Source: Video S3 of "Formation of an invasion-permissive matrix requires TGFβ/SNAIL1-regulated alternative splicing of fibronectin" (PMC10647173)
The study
The authors study fibronectin, an extracellular matrix protein whose alternative splicing can include or skip a segment called extra domain A (EDA). Mouse embryonic fibroblasts (MEFs) engineered to make only EDA-including (EDA+) or only EDA-lacking (EDA–) fibronectin deposit three-dimensional matrices in culture. The fibroblasts are then removed (decellularization) and other cells are placed on the matrix left behind.

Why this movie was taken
It is one of three movies of EpRas cells (Ras-transformed EpH4 breast cells) on different substrates; the other two show glass coverslips and EDA– matrix. Here EpRas cells were plated on decellularized matrix from EDA+ MEFs that had been treated with 5 ng/mL TGFβ. Recording began 24 h after plating and ran overnight, one image every 15 min, 61 frames. Single panel, greyscale transmitted light that looks like phase contrast; no fluorescent marker is mentioned. No clock or scale bar is visible, and the scale is not given.

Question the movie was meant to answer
How do EpRas tumour cells move and arrange themselves on this matrix over the night?

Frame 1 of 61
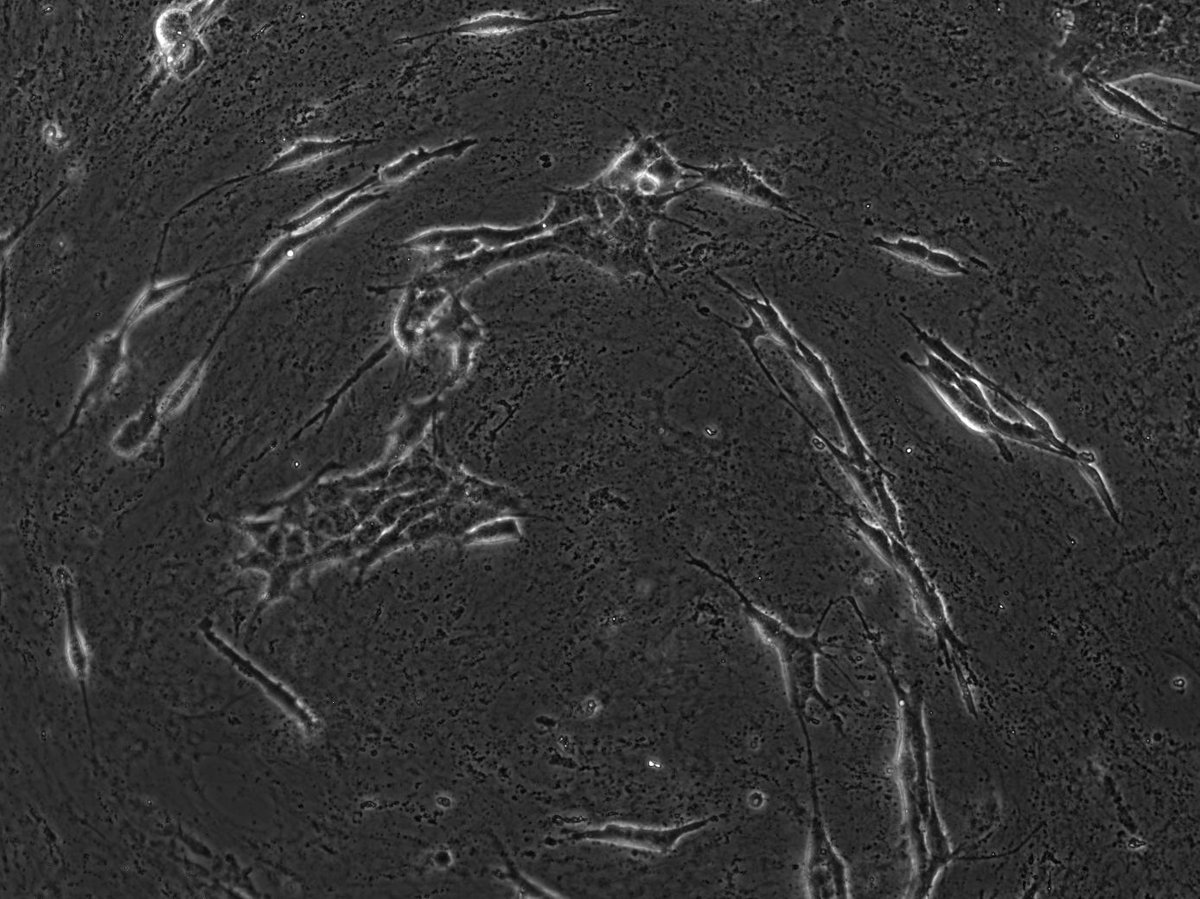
EpRas tumour cells are spreading on a fibroblast-made matrix whose makers have been removed, leaving fibronectin with its EDA segment and, probably, other matrix proteins and bound growth factors. Cells generally grip fibronectin through integrins, which link it to actin; traction against these adhesions lets them elongate and crawl, while fibres can steer them by contact guidance. In other work, EDA engages integrins such as α4β1 and α9β1, and Ras-transformed EpH4 cells shift from cohesive epithelium toward a mesenchymal form when TGFβ signals. The movie tests whether cells on this matrix move singly, in files or as sheets, and in which directions.

At 24 h after plating, both forms coexist. Some cells remain in cohesive islands, packed side by side with shared borders, and thin processes reach out from the island edges. Many others are spindle-shaped, with long tapered ends, alone or joined end to end and side by side in strands. Neighbouring spindles share orientation, curving in arcs around a cell-poor centre, and faint streaks in the substrate run roughly parallel to some of them. The cells are therefore probably reading the fibre alignment left by the fibroblasts, though cell–cell contact could also align them. One frame cannot show who is migrating.

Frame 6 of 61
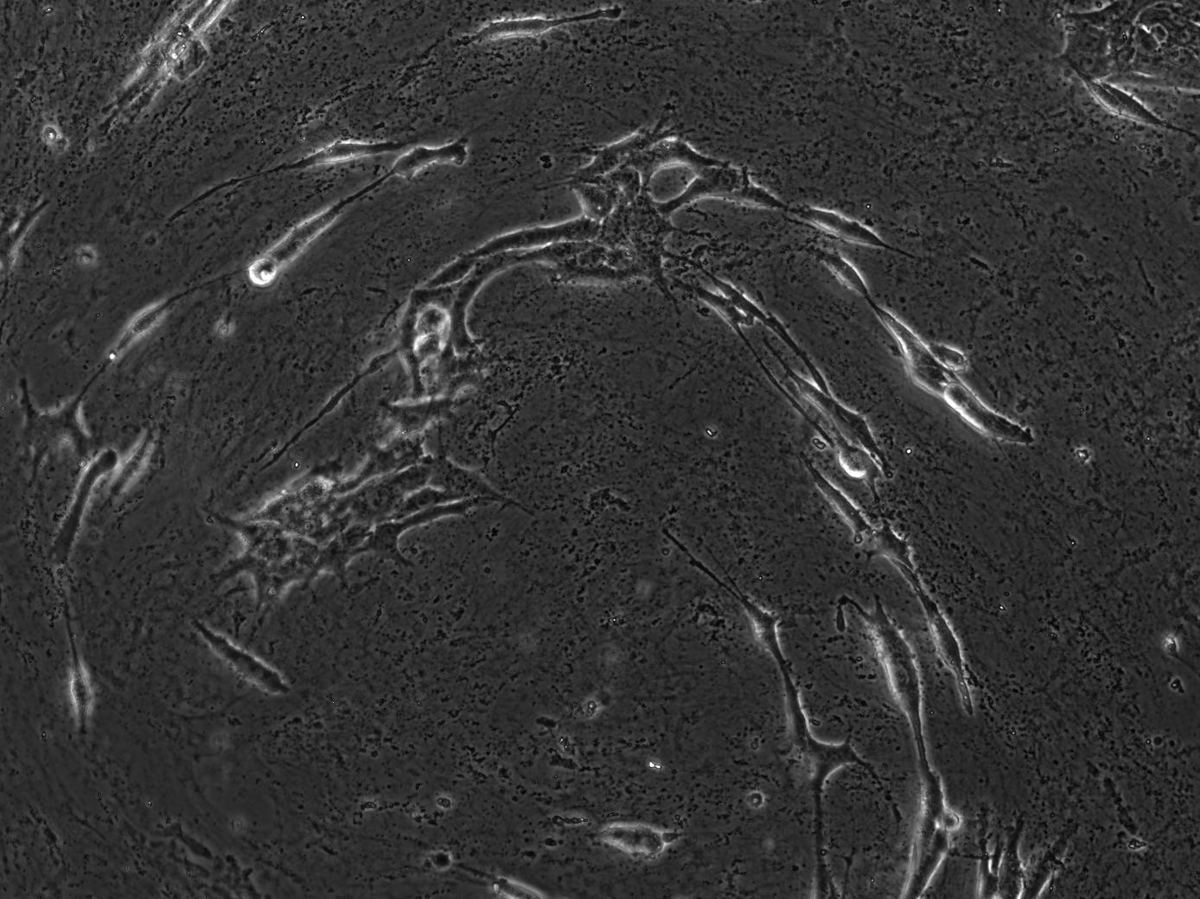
The EpRas spindles are crawling along their own long axes, following the arc in both directions over about 75 minutes. On the right, a lone cell and the clustered spindles behind it travel up the arc toward the upper island; the lone cell draws close to the island's end and the cluster pulls in its far tail. On the left, several cells slide the opposite way. This supports contact guidance, in which aligned fibres set an axis but not a direction; front–rear polarity probably comes from each cell's Rac-driven protrusion and Rho-driven rear contraction.

Cell–cell bonds are being remodelled too: the long right-hand file loosens into shorter units, while the islands stay joined and a gap opens within the upper one.

These cells also proliferate. A spindle at the top rounds up, becomes a doublet within 15 minutes and re-elongates, consistent with division. A similar doublet appears in the right-hand file, also probably mitotic.

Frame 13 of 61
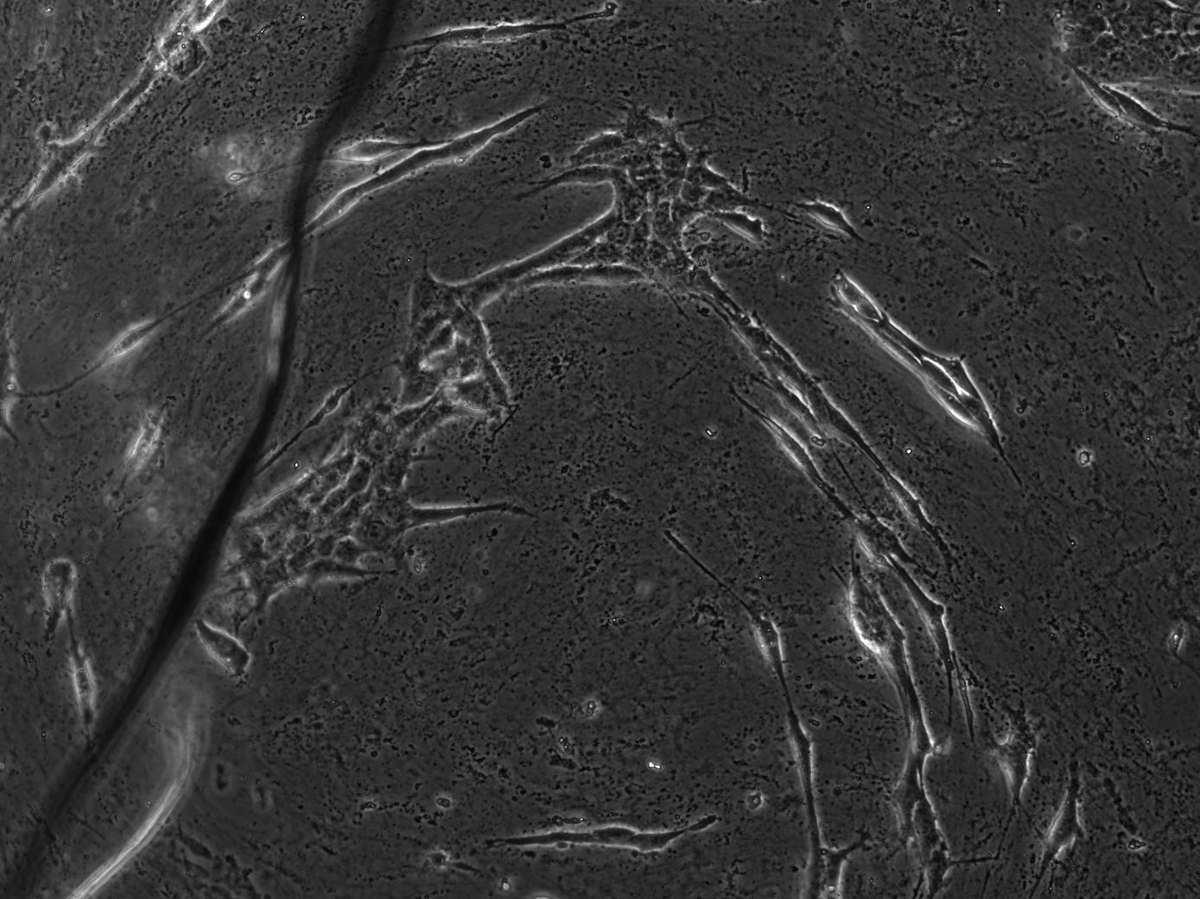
The EpRas cells are now strengthening collective contacts while continuing to elongate along the arc. The gap in the upper island closes within about 45 minutes, so it was a transient loosening. The left-hand islands knit into a more continuous sheet as the bright, heaped cells between them flatten. Smooth, concave borders between islands suggest tension carried through cell–cell junctions and a contractile actin edge, though no marker shows either.

On the right, one cell changes collective. The leading spindle of the outer cluster parts from its followers within 45 minutes, and by about 75 minutes it sits at the upper island's border with its rear drawn up. The cells it leaves shorten and brighten, then push their front up the arc after it while their rear stays put, so the cluster lengthens into slim parallel spindles. Spindles nearer the centre draw into a longer, tighter strand still rooted in the upper island. A compact cell below the arc stretches into a long spindle, possibly after division. Ras-transformed cells here therefore mix epithelial cohesion with mesenchymal shape, probably tuning adhesion locally. The dark strand at the end is out-of-focus debris hiding some left-hand cells.

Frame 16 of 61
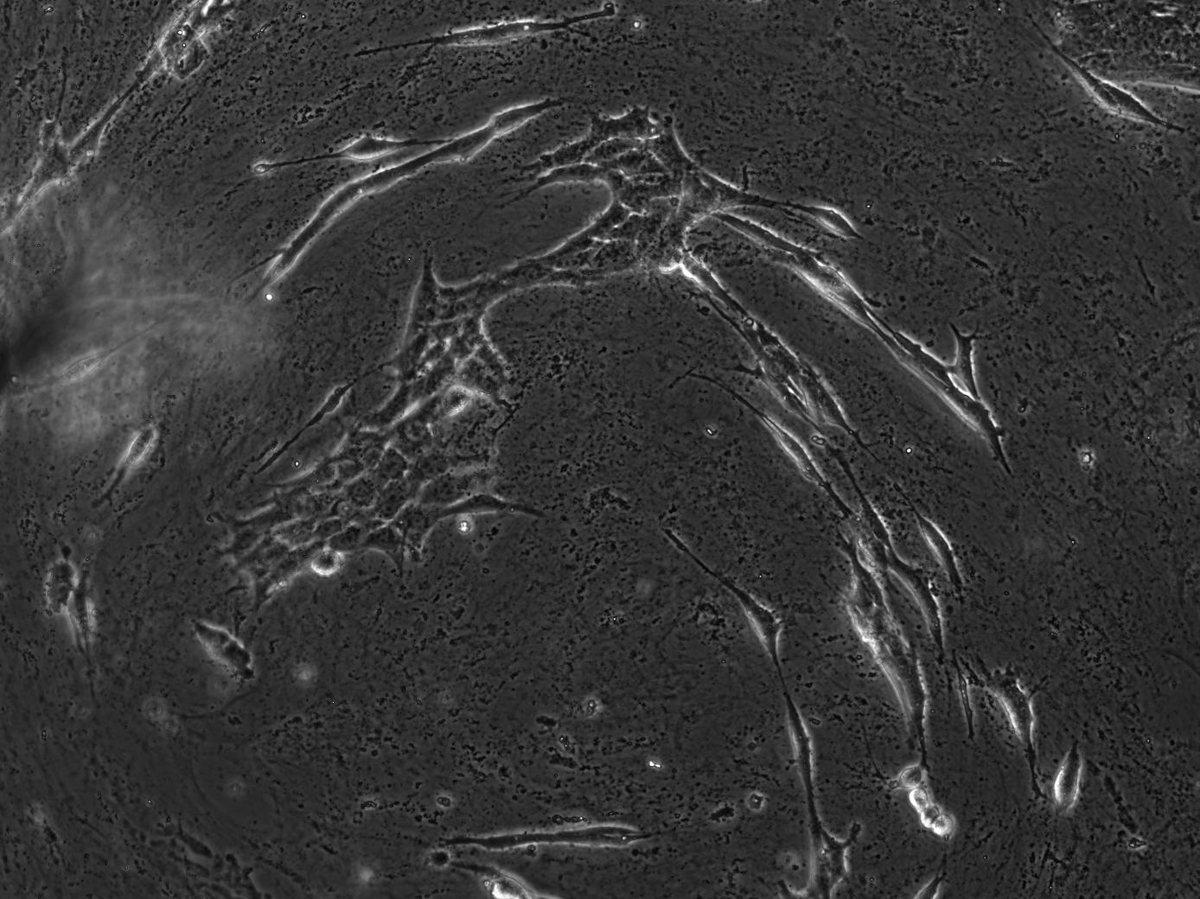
The upper EpRas island is linking with its neighbours into a branched network. The cell that had reached its border elongates back along the arc while the outer cluster's front keeps climbing toward it, and within 30 minutes their tips meet. Both sides therefore close the gap. The lone cell beside them now also appears linked to the island. Contact guidance probably puts these cells on a shared path, letting protrusions meet and junctions form, though transmitted light cannot distinguish adhesion from overlap.

The left-hand islands flatten further into one continuous sheet, with a rounded cell at its lower border, possibly entering mitosis. At the lower end of the inner strand, two cells appear round within 15 minutes, then become a bright, lobed chain; this could be mitotic rounding and division or detachment and death. The strand above them shortens into a compact bundle. Below the arc, a long spindle slides along its axis, away from the strands, as its trailing end retracts.

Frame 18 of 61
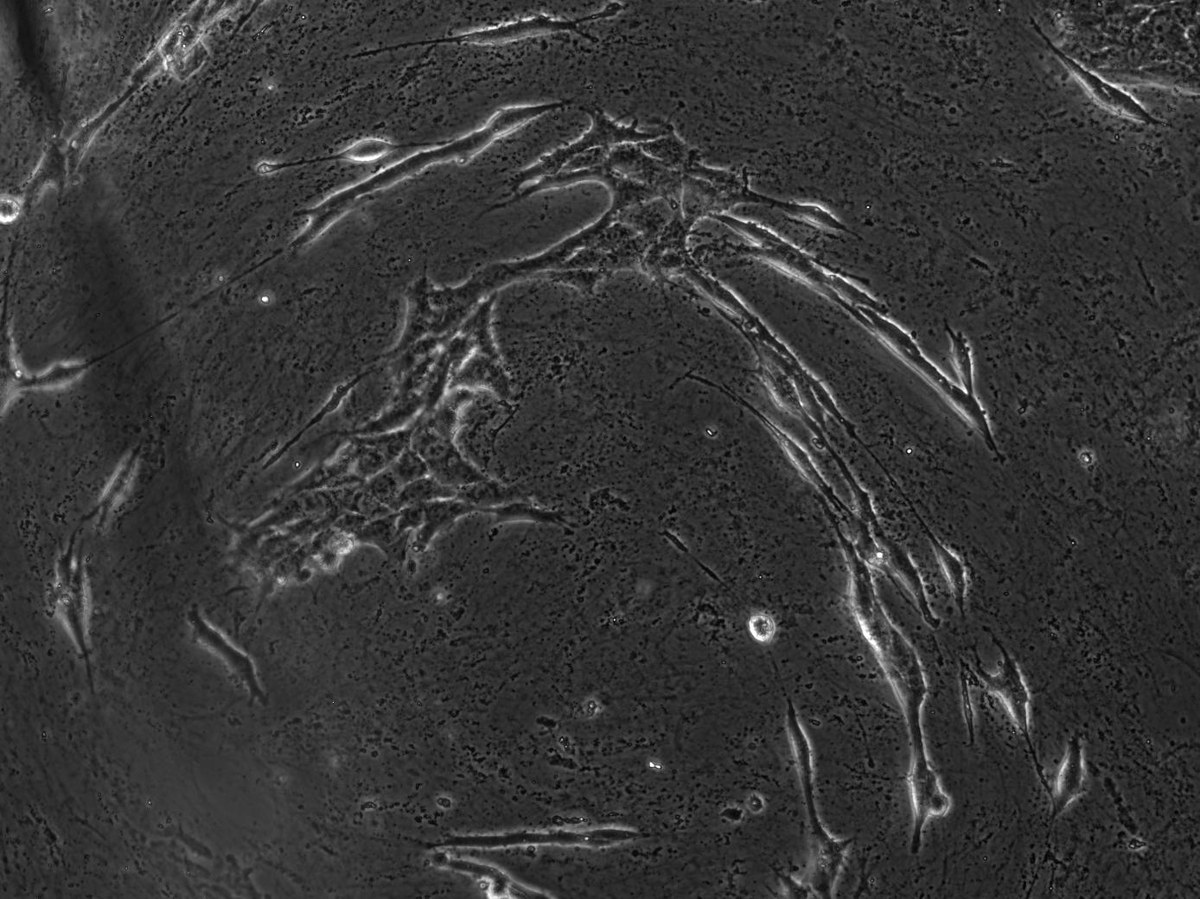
The EpRas cells keep cycling within this migrating population, temporarily giving up their spindle shape to divide. A spindle inside the arc, in line with another below it, draws its cytoplasm into a compact body within 15 minutes and is a bright sphere by 30 minutes, leaving a thin streak where its process lay. This is probably mitotic rounding: in other cells, cortical actomyosin stiffens while focal adhesions disassemble, leaving retraction fibres that can orient the spindle. Daughters are not visible yet, so detachment or death remains possible.

The lobed chain at the lower end of the inner strand flattens and elongates again, which makes death less likely than I suggested earlier and favours division. The round cell on the left sheet's border also loses its spherical form and merges back into the sheet.

That sheet is not uniformly tightening: its inner edge draws back into a curved notch. Above it, the long spindle pair retracts its lower end up the arc, while a fine thread continues toward a cell at the far left.

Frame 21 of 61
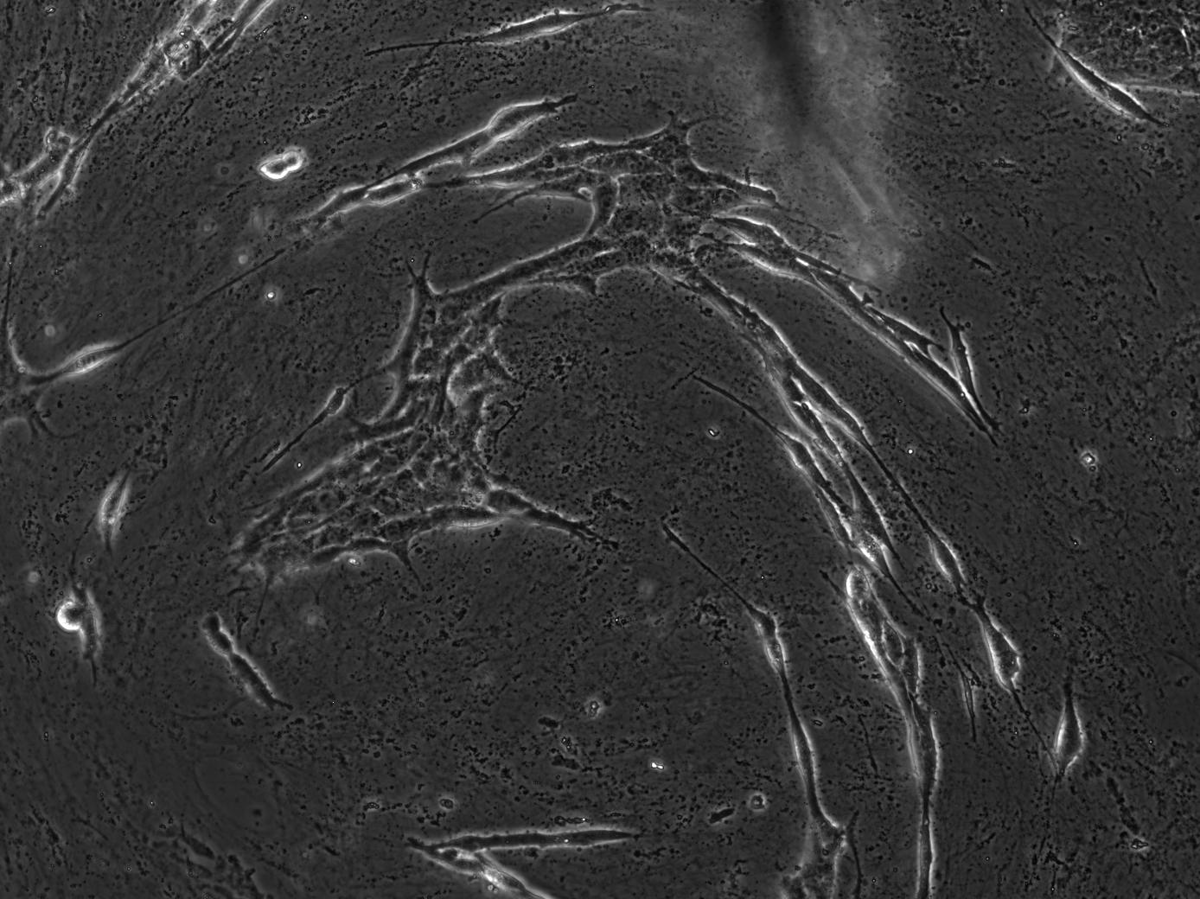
The EpRas cells complete divisions and return to the matrix as migrating spindles, which settles the doubt about the sphere inside the arc. It becomes a doublet within 15 minutes, and by the next frame a cell has re-extended along the streak left by its mother while another lies in line with the spindle below. Retraction fibres, and probably the matrix alignment, thus seem to restore the mother's axis. The spindle above the arc repeats the sequence, rounding and then forming a doublet that has not yet respread. At the far left, one of two paired spindles rounds within 30 minutes, probably entering mitosis. The rod-shaped cell below the left sheet stays a rod throughout, narrowing at its middle; the round body beside it in one frame is separate and out of focus.

The upper island meanwhile sends its left arms along the arc to meet the long spindle pair. On its right, a lone cell contracts back into the island, leaving thin threads. The left sheet's lower edge smooths, consistent with junctional tension, and its tip extends toward the new process. The inner strand loosens as its lower bundle slides away along the arc.

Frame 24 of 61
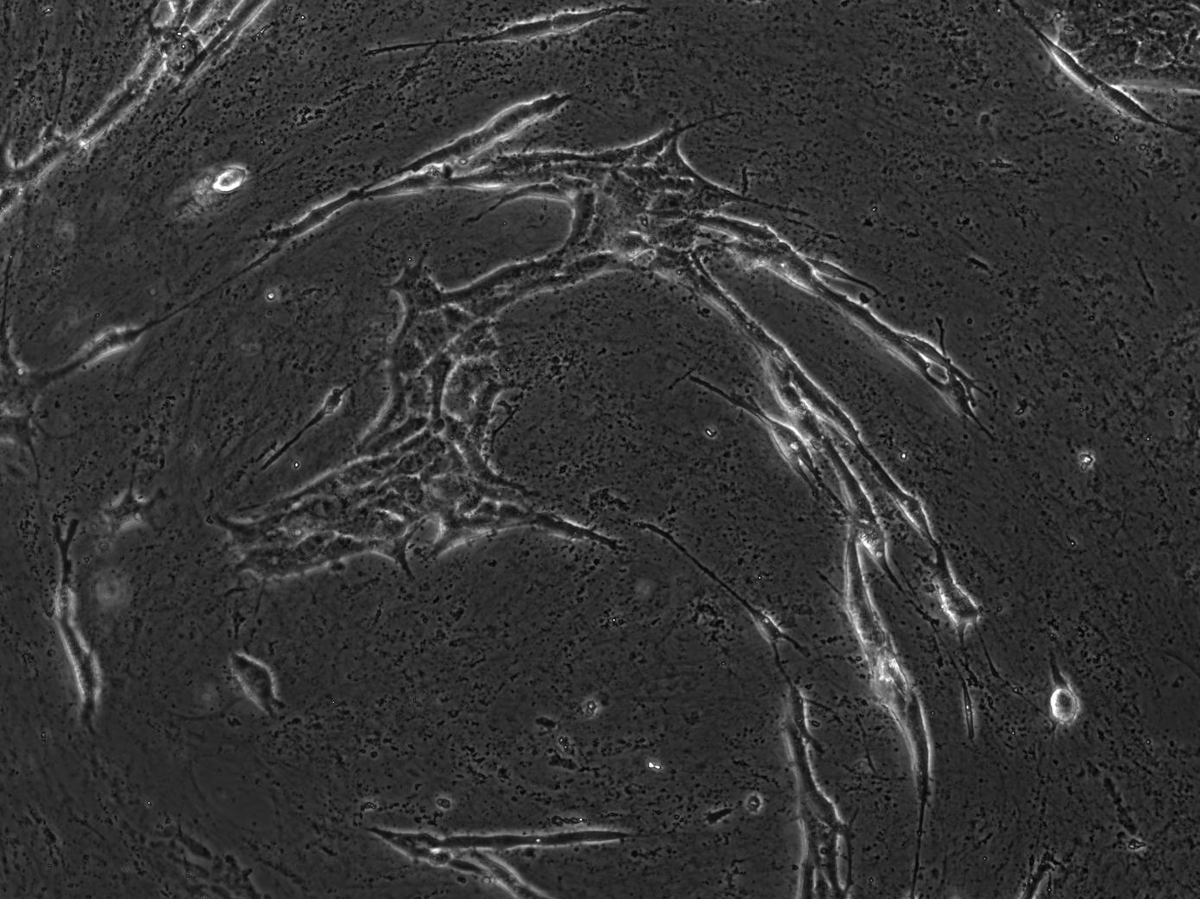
The EpRas cells are turning their islands into tensioned cords while dividing inside them. The upper island draws into long strands under sharp, concave edges, and the upper part of the left sheet thins into a mesh. Shared contractility pulling on strong matrix anchors would probably produce both. The cords also lengthen: the spindle pair re-extends down the arc toward the far-left cell, and a spindle inside the arc has nearly reached the left sheet's tip. On the outer side, a file cell reverses, shortening back up toward its strand.

Cells round within 15 minutes at the sheet's lower border and in the inner strand's lower bundle, then flatten without leaving, consistent with division inside the collective. The sphere at the far left becomes a doublet within 15 minutes, and by 45 its products lie with the neighbouring spindle in one long profile, so that division is complete. The doublet above the arc resolves unevenly, with one body still round and the other probably spreading, while the lone spindle at far right is newly rounded.

The rod below the sheet shortens into a compact oval without ever becoming a sphere, so retraction of its ends is likelier than division.

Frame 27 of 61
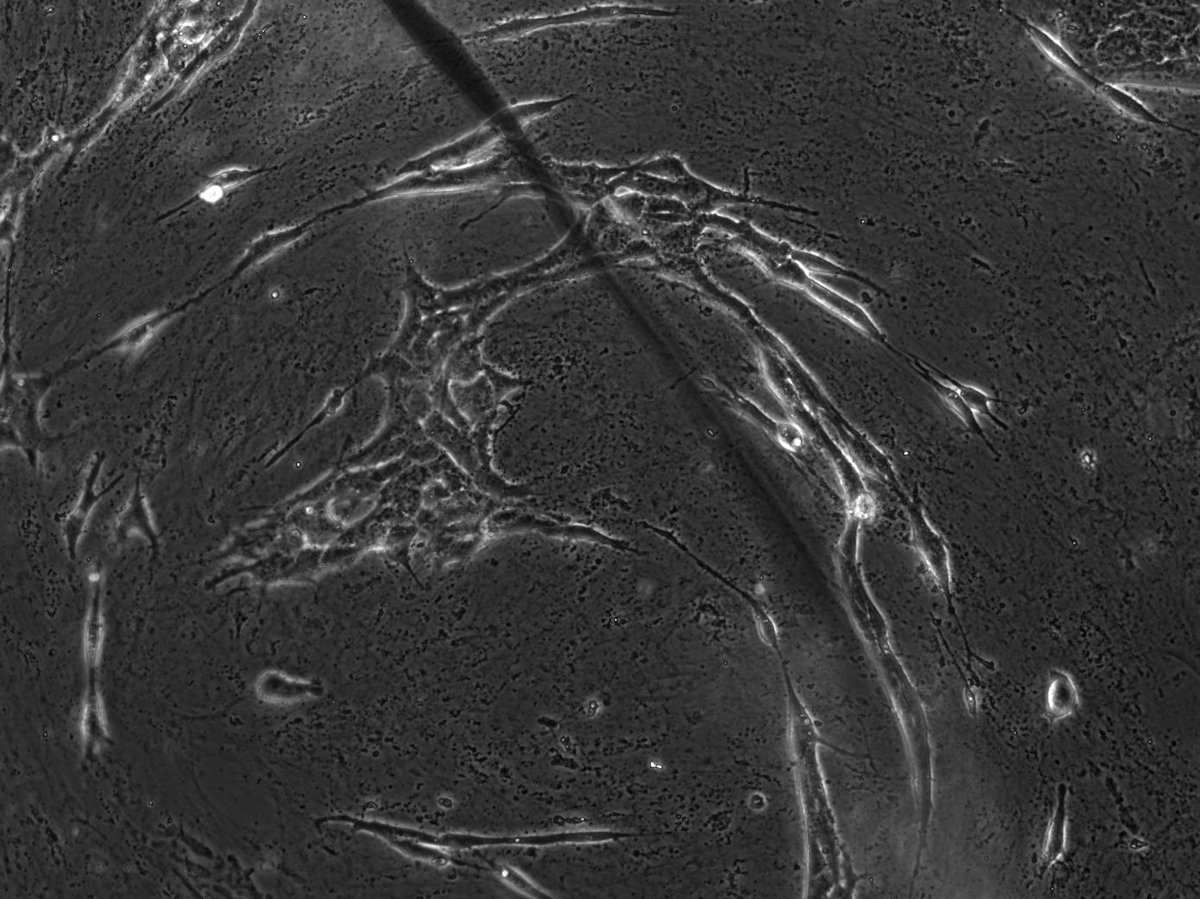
The EpRas cells are exchanging positions along cords that persist, pulling some links thin while closing others. On the outer side, the compact cluster splays into slim spindles and then draws together again, as its connection to the upper island narrows to a thin tether; tension has probably stretched this link without visibly breaking it. Toward the far left, the opposite happens: a spindle slides up the arc until its body nearly meets the spindle pair. The long far-left profile resolves into three cells: a forked one climbs away along the arc, and two in line below begin to part along their shared axis. These are probably the earlier sphere's daughters and its neighbour, though overlap hides which is which.

The inner strand's branch point rounds up within 15 minutes, as does a cell beside it; mitosis is likely but unproven. The far-right sphere has stayed round for about an hour without forming a doublet, so slow mitosis, arrest or death are all possible. Above the arc, one body has spread, but its partner is small and very bright, making an unequal or dying daughter plausible. A drifting out-of-focus fibre hides parts of the island and strand.

